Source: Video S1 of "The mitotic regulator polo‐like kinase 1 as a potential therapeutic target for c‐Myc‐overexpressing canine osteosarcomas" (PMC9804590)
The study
The authors examine two proteins, polo-like kinase 1 (PLK1, a kinase that acts in chromosome segregation, spindle assembly and cytokinesis) and c-Myc, in canine osteosarcoma. They measure both in tumour samples and cell lines, and test the PLK1 inhibitor BI 2536 on cultured cells.

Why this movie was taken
It accompanies the cell morphology experiment on D17, a canine osteosarcoma line with high PLK1 and c-Myc. Four panels play together, labelled in the frames: Control (top left), 2.5 nM (top right), 7.5 nM (bottom left) and 15 nM (bottom right) BI 2536. Controls in the paper are described as DMSO-treated or untreated; which is shown here is not stated. The images are greyscale transmitted light, apparently phase contrast, with no fluorescent marker. A Leica AF6000 LX microscope was used for morphology. The paper examines morphology at 12 and 24 h of treatment, but the frame interval and total duration of this movie are not given, and there is no clock or scale bar.

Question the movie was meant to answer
Does BI 2536 affect the appearance and behaviour of D17 cells over time, and does any effect depend on concentration?

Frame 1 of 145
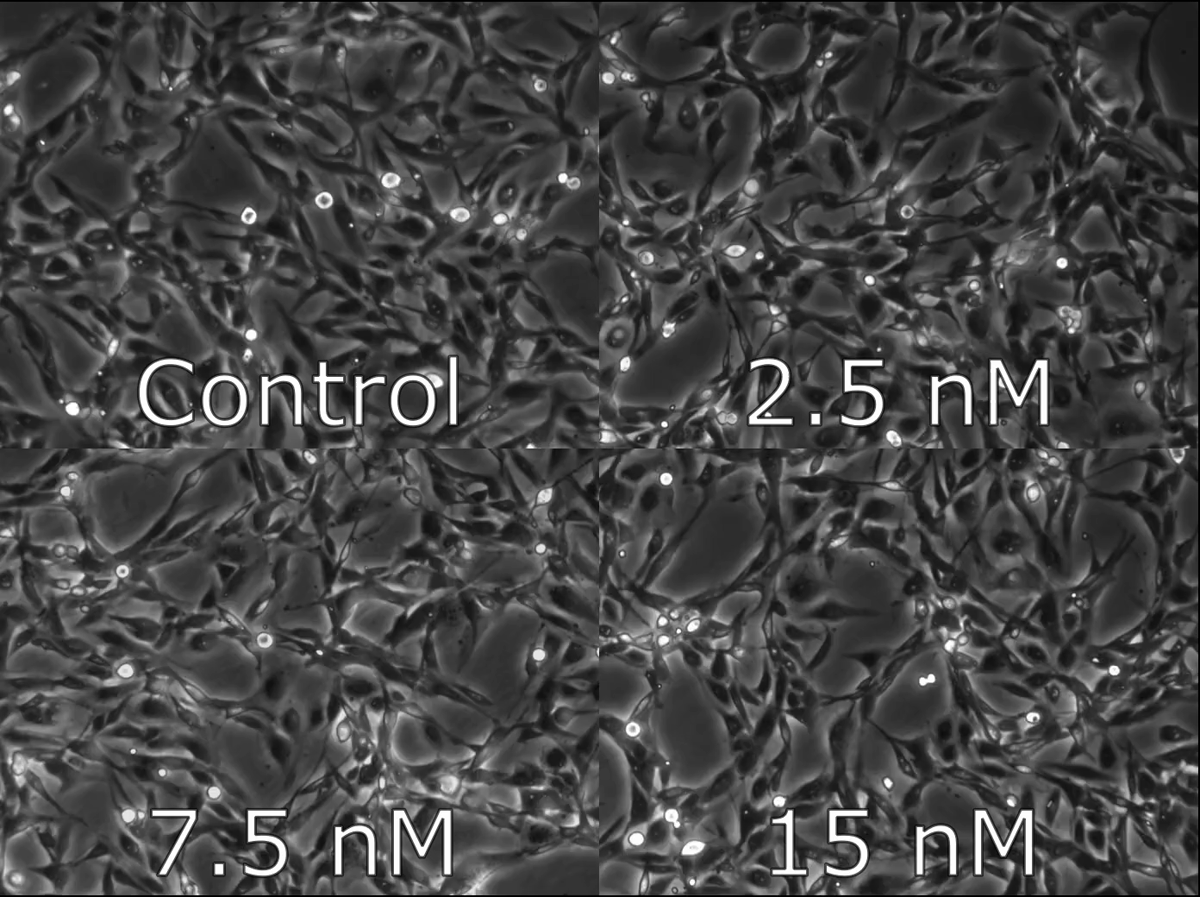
D17 cells are adherent canine osteosarcoma cells that crawl, form changing contacts with neighbours and divide without normal restraint. At the start, all four cultures share one state: most cells are spread, spindle-shaped or polygonal, drawn into thin processes and linked in a loose network around patches of bare substrate, so adhesion and the cytoskeleton look intact at every dose.

A few cells in each panel are round and phase-bright because they have pulled up from the substrate and become thicker. Adherent cells normally do this on entering mitosis, but dying or loosely attached cells look similar, and one frame cannot separate them. In the 15 nM culture a bright, two-lobed pair on bare substrate could be a cell finishing division or a blebbing cell.

In dividing cells generally, PLK1 matures centrosomes, helps build the bipolar spindle and attach chromosomes, and later promotes cytokinesis. BI 2536 blocks its kinase activity, which in other lines holds the spindle checkpoint on and keeps cells rounded. Since cells cycle asynchronously, any such effect should build up as successive cells reach mitosis. The test is whether rounded cells divide and respread, or accumulate and die, and at which dose. No dose difference is evident yet.

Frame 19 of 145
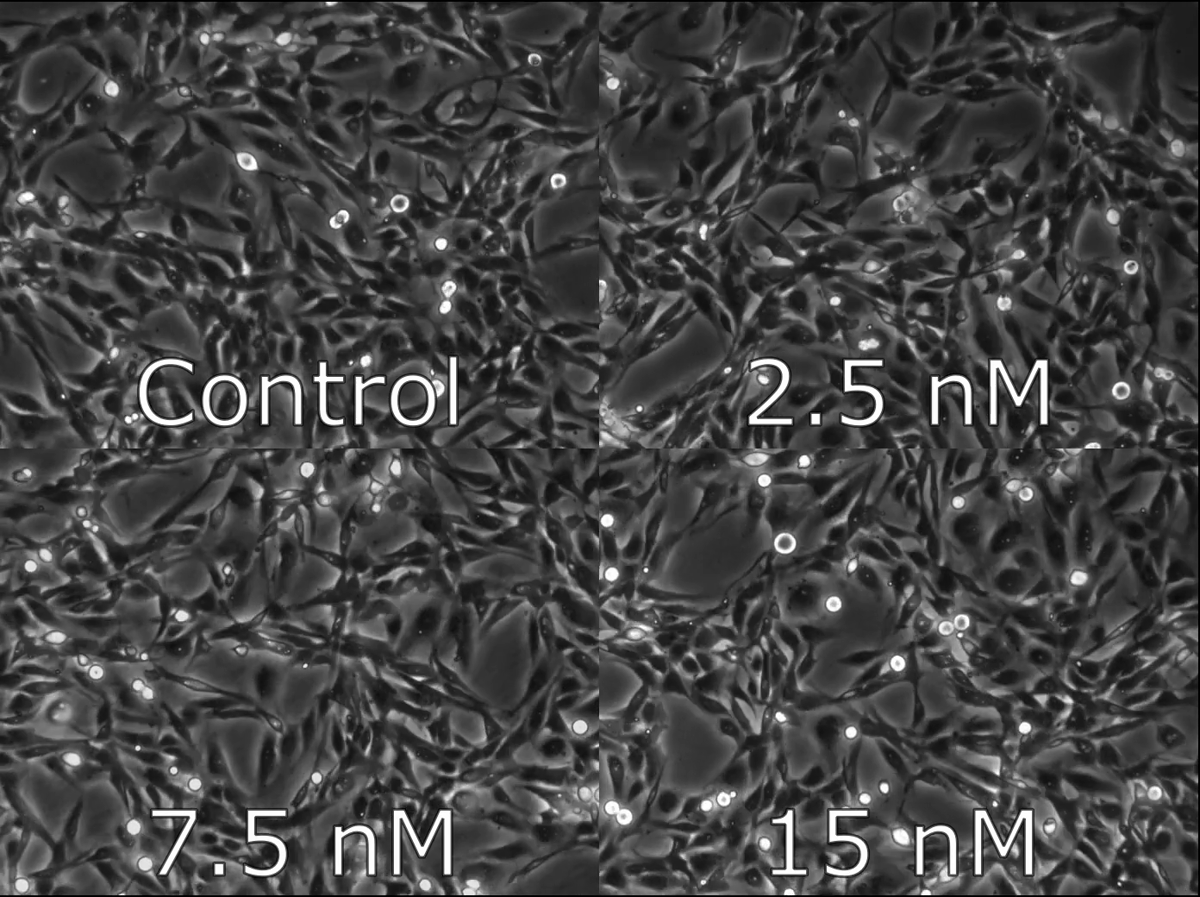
The 15 nM culture, and less clearly the 7.5 nM one, is beginning to accumulate rounded cells, as expected if cells reach mitosis and leave it slowly. At 15 nM one large cell beside a bare patch retracts to a sphere early in the interval, then stays round without visibly dividing or respreading. Two neighbours near the panel's edge also remain round through the later part, and a 7.5 nM cell that rounds up midway is still round. Inhibited PLK1 probably leaves their spindles poorly assembled and the checkpoint on, though without a chromosome label, detachment or early death remains possible.

The block is not yet complete at 15 nM: the bright two-lobed pair on bare substrate dims and stretches out into spread form within about five frames, as a cell finishing division would, perhaps because it was already past the steps that most need PLK1.

Control and 2.5 nM cultures show no clear build-up. Several of the control's initial round cells are gone from their places while others have appeared, consistent with normal turnover, although one rounded control pair and a few single round cells also linger.

Spread cells at every dose keep their processes and contacts, so the change is confined to a subset rather than general loss of adhesion.

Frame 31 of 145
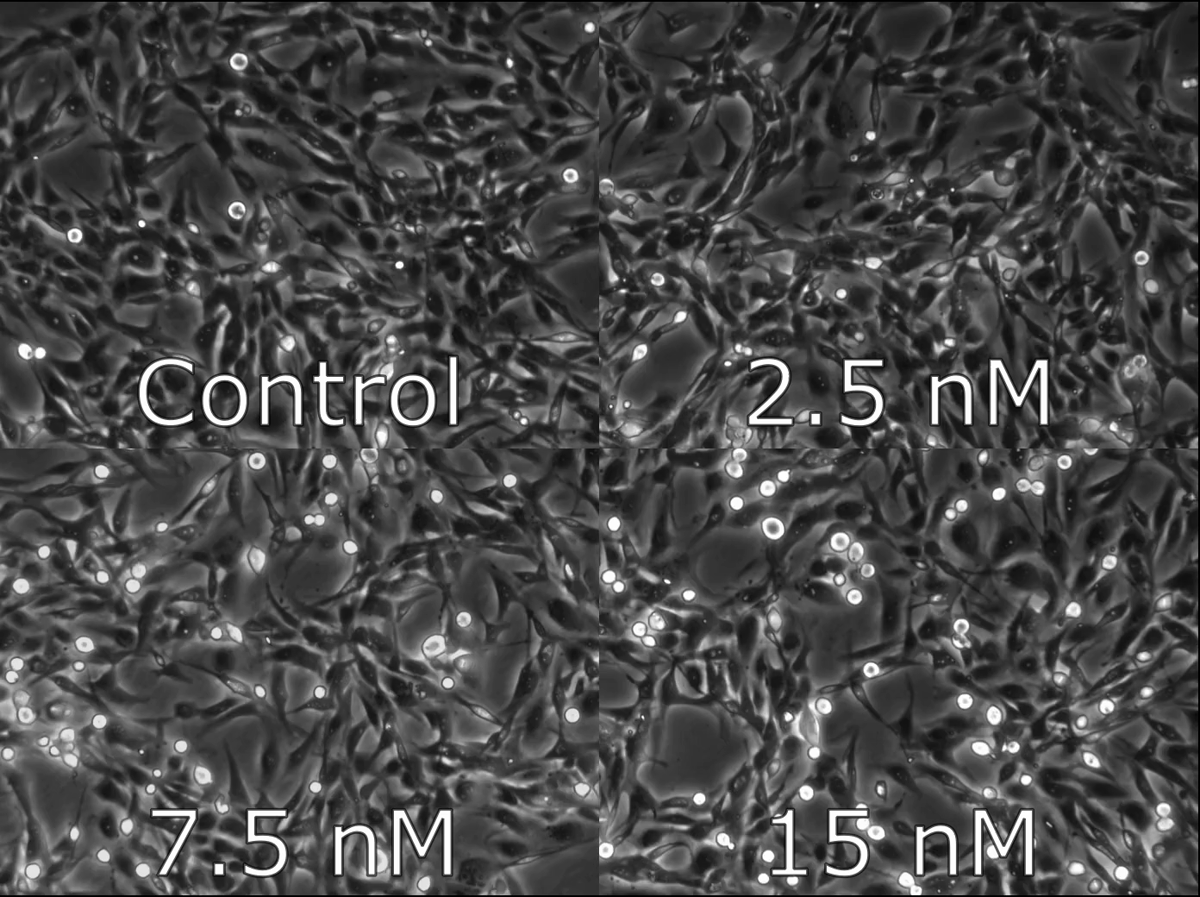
The 7.5 and 15 nM cultures are now clearly accumulating rounded cells, as expected if asynchronous cells keep entering mitosis but rarely complete it. Part of this build-up is unseen: all four cultures rearrange between frames 30 and 31 about as much as over five or six ordinary frames, so the recording probably skips time there. Across that step the rounded cells at both higher doses rise by about half or more, and none of this can be read as a sudden acceleration. At 15 nM the large sphere beside the bare patch stays round without dividing, and after the skip several new round neighbours stand nearby. The 7.5 nM culture now matches it in rounded cells. PLK1 activity has probably fallen too low for reliable spindle assembly and chromosome attachment, keeping the checkpoint active, although phase contrast cannot exclude detachment or early death in some cells.

Many control cells round up transiently: one bright cell becomes two-lobed, then a dimmer, flattening pair, consistent with division and respreading, and the lingering pair also loses its brightness. A few single control cells, however, stay round. The 2.5 nM culture likewise keeps few round cells, placing the threshold for this visible effect between 2.5 and 7.5 nM. Many cells remain spread at the higher doses, probably because they have not yet reached mitosis.

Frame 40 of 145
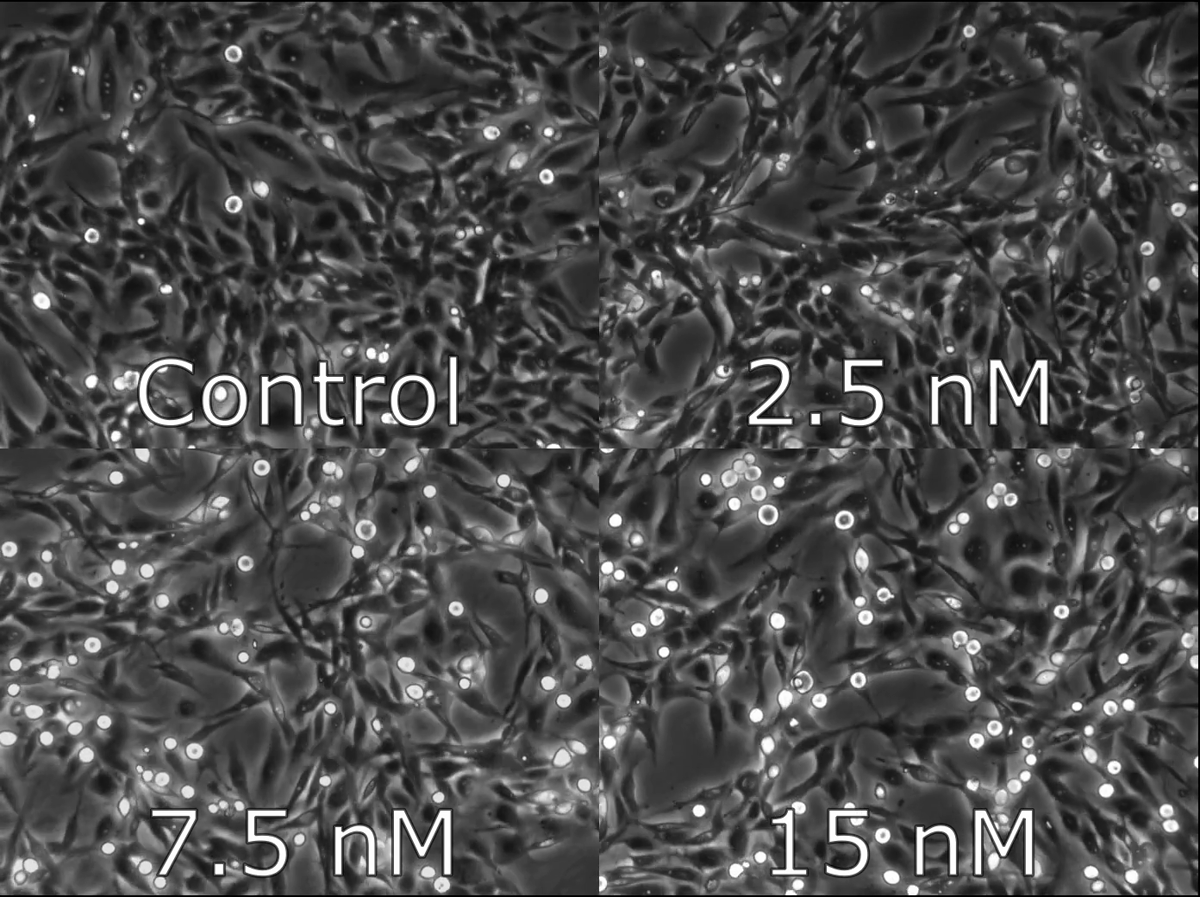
The 7.5 and 15 nM cultures keep trapping cells in the rounded state, and 7.5 nM now looks about as affected as 15 nM, so the response to dose may be close to its ceiling. Many individuals persist: the large 15 nM sphere and an isolated round cell at 7.5 nM last the whole interval as new round cells join them. The 15 nM cells are also changing in kind. A cluster of dimmer, joined lobes appears near the large sphere, and another cell stays lobed and thin-rimmed. These could be blebbing, early death or abnormal cytokinesis, which phase contrast cannot separate. The block may leak at 7.5 nM, where one bright, irregular cell loses its brightness, perhaps by respreading.

At 2.5 nM, a bright cell beside a bare patch becomes a pair and quickly dims, consistent with completed division; enough PLK1 activity probably remains.

Several control cells also stay round throughout, so persistence alone does not prove drug-induced arrest. The stronger evidence is the much greater accumulation at the higher doses.

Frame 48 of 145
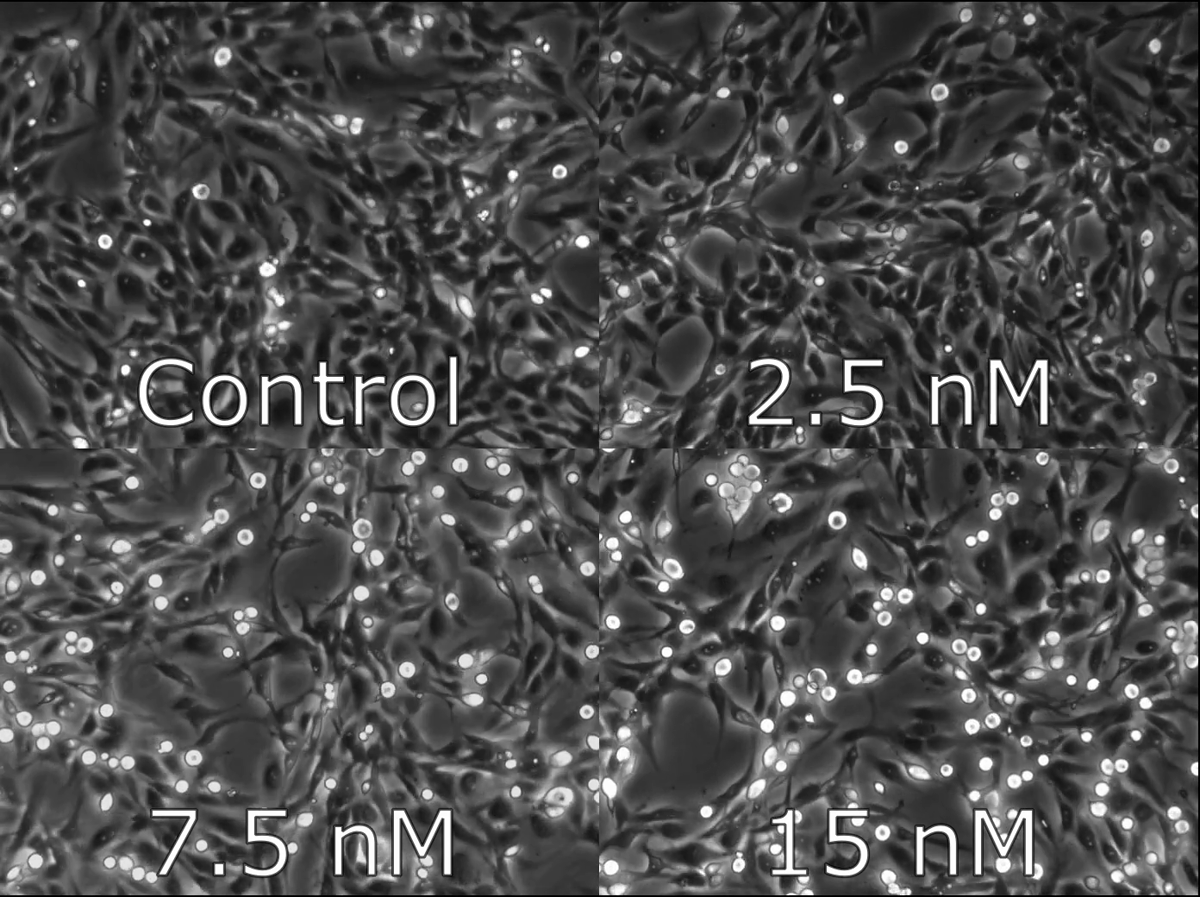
At 15 nM some long-rounded cells now seem to be leaving that state abnormally rather than dividing and respreading. The large sphere, round since early in the movie, ends this interval with an irregular, crescent-like outline. The lobed cluster beside it has become more grape-like, and similar dim, lobed groups have appeared near the panel's edge. Prolonged mitotic arrest is known to trigger apoptosis or abnormal exit in other lines, so blebbing death or failed cytokinesis is likely, but phase contrast cannot tell which. The 7.5 nM culture keeps gaining round cells and shows small lobed groups too, while both cultures retain many spread cells.

Control cells supply a reference for timing: several bright cells become pairs within a frame or two, and one pair has left its place soon after, consistent with quick division and respreading. One control column instead breaks into small bright lobes, either clustered divisions or some death without the drug. The 2.5 nM culture still shows no build-up.

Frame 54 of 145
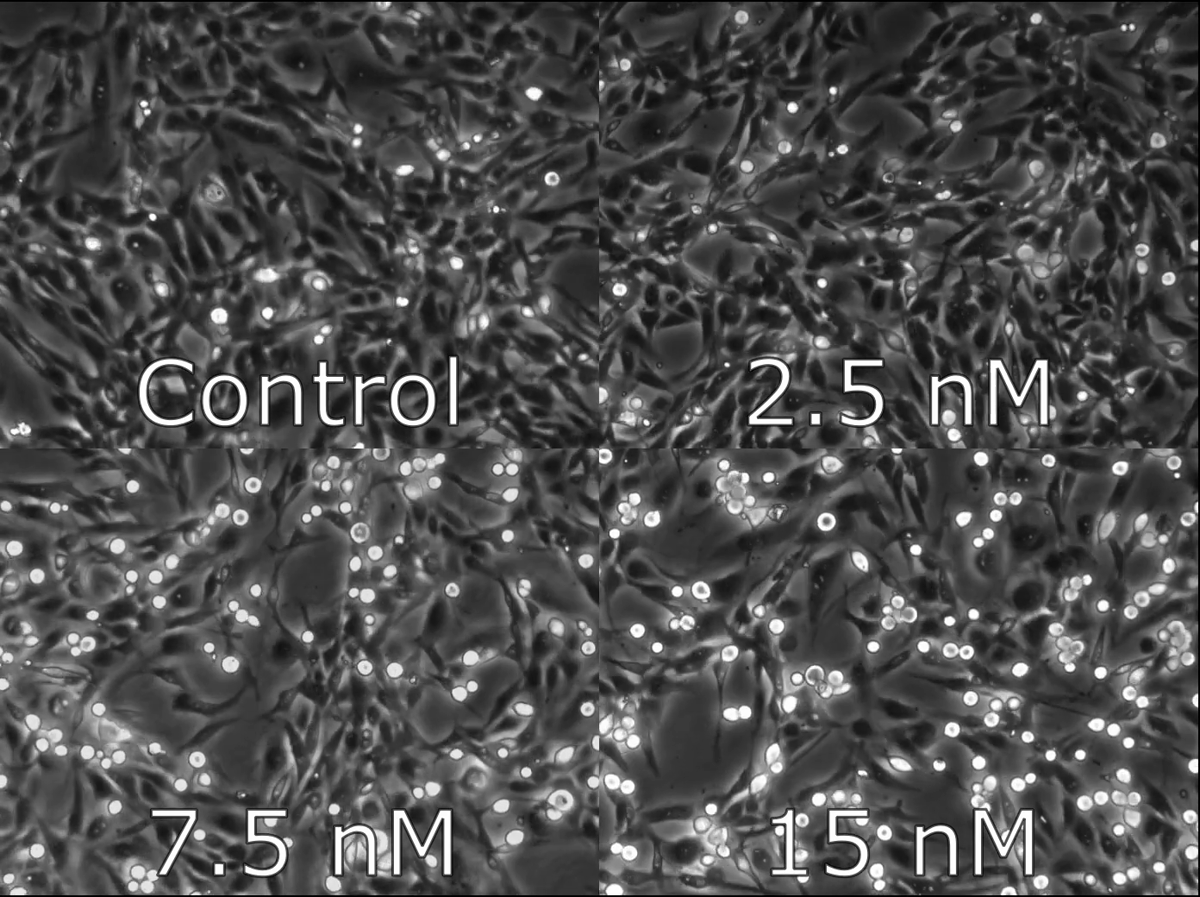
The 15 nM culture is shifting from simply trapping rounded cells to losing them by abnormal routes. The large sphere that had turned crescent-like collapses within a frame or two into a small, irregular, granular remnant and never respreads, which makes death its likeliest fate. Elsewhere, three neighbouring round cells become a tight cluster of dim and bright lobes, and at least two more grape-like clusters form toward the far side. Large blebs from dying cells or failed, multipolar cleavage would both give these lobes; either could follow a long arrest with too little PLK1. Arrest continues alongside, since a ring-like round cell near the remnant lasts the whole interval.

At 7.5 nM cells keep accumulating, with further lobed clusters, so the same sequence seems to be under way there.

Control and 2.5 nM round cells keep turning over: several are gone from their places as others appear. A few pale, thin-rimmed spheres at 2.5 nM may be abnormal, but I see no build-up.

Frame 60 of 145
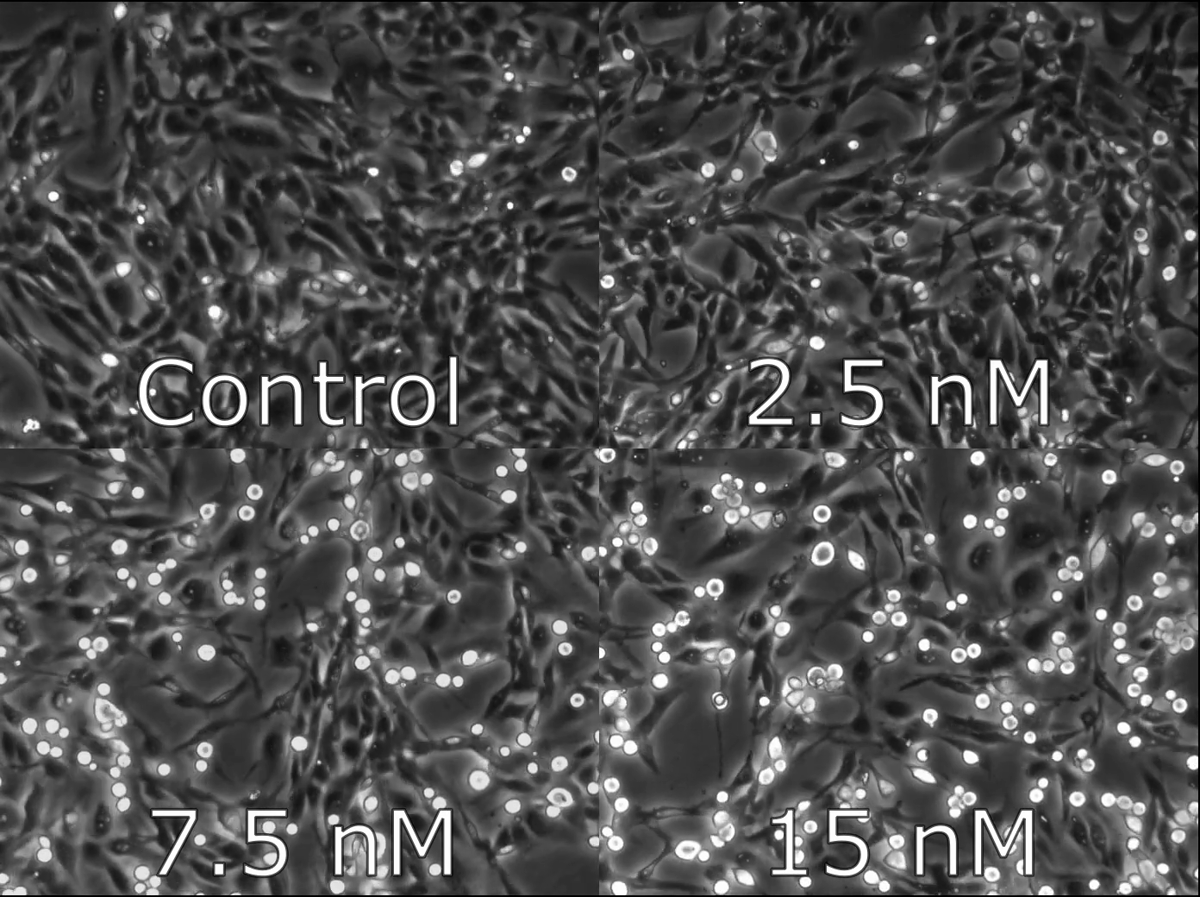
At 15 nM, spread cells are still feeding the rounded pool while earlier rounded cells break up. One large, flat cell beside a spindle-shaped neighbour contracts over two or three frames into a bright ovoid, consistent with mitotic entry; its size might reflect an earlier failed division, but that is a guess. A bright pair on the bare patch quickly becomes one small, ring-like body that persists, perhaps through death or loss of one partner, or one sitting over the other. The large round cell beside the central lobed cluster turns lobed too, so abnormal exit continues.

Some grape-like clusters become groups of compact, brighter spheres rather than debris. This makes aberrant cleavage, or simple clumping of separate arrested cells, more plausible for those clusters than I suggested, though apoptotic fragmentation is not excluded.

The 7.5 nM culture stays heavily rounded, and one hazy area condenses into a bright, irregular body. Control cells remain densely spread with fewer round cells; 2.5 nM cells show a pale, lobed body or two but still no accumulation.

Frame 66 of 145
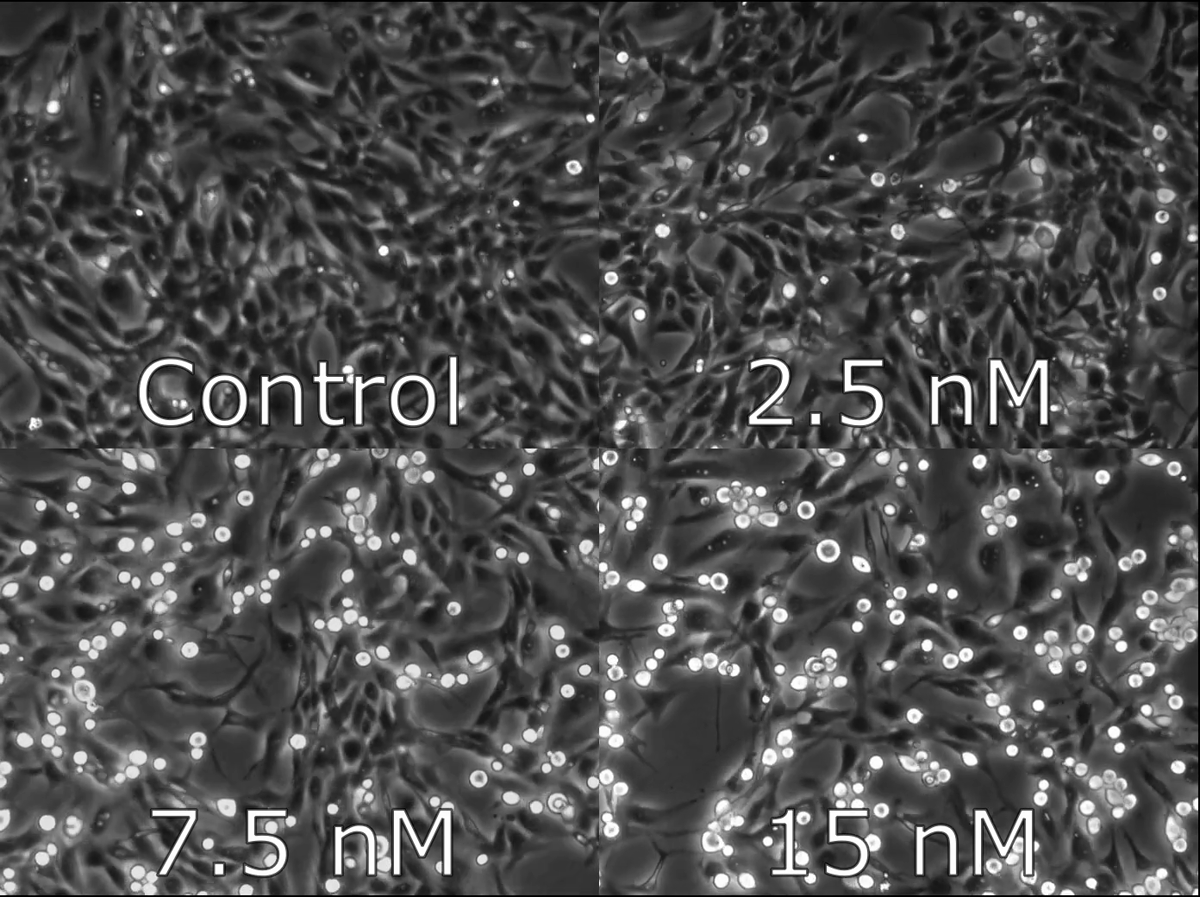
The 15 nM culture is still feeding its rounded pool faster than it empties, so new arrest and abnormal exit run side by side. One long, pale cell draws in along its own process, becomes ovoid within about two frames and is a bright sphere by the end. The large cell that contracted earlier completes its rounding into a sphere and stays undivided, as expected if it is held in mitosis with too little PLK1. Elsewhere, a few neighbouring round cells gather into a tight, lobed group that then pales. At least there, clumping of separate cells contributes to the grape-like form, so not every cluster marks one failed division. The small ring-like body on the bare patch moves up beside a thin process toward the round cells at the margin, and on the way opens out into two spheres again. Its two partners had therefore only overlapped; neither had died or been lost, and neither respreads.

At 7.5 nM, the irregular body noted before settles into a ring-like sphere amid persistent rounding. Control cells form a nearly continuous layer with few bright cells. Those at 2.5 nM now keep visibly more round cells than control, possibly a mild mitotic delay, though the control's decline exaggerates the gap.

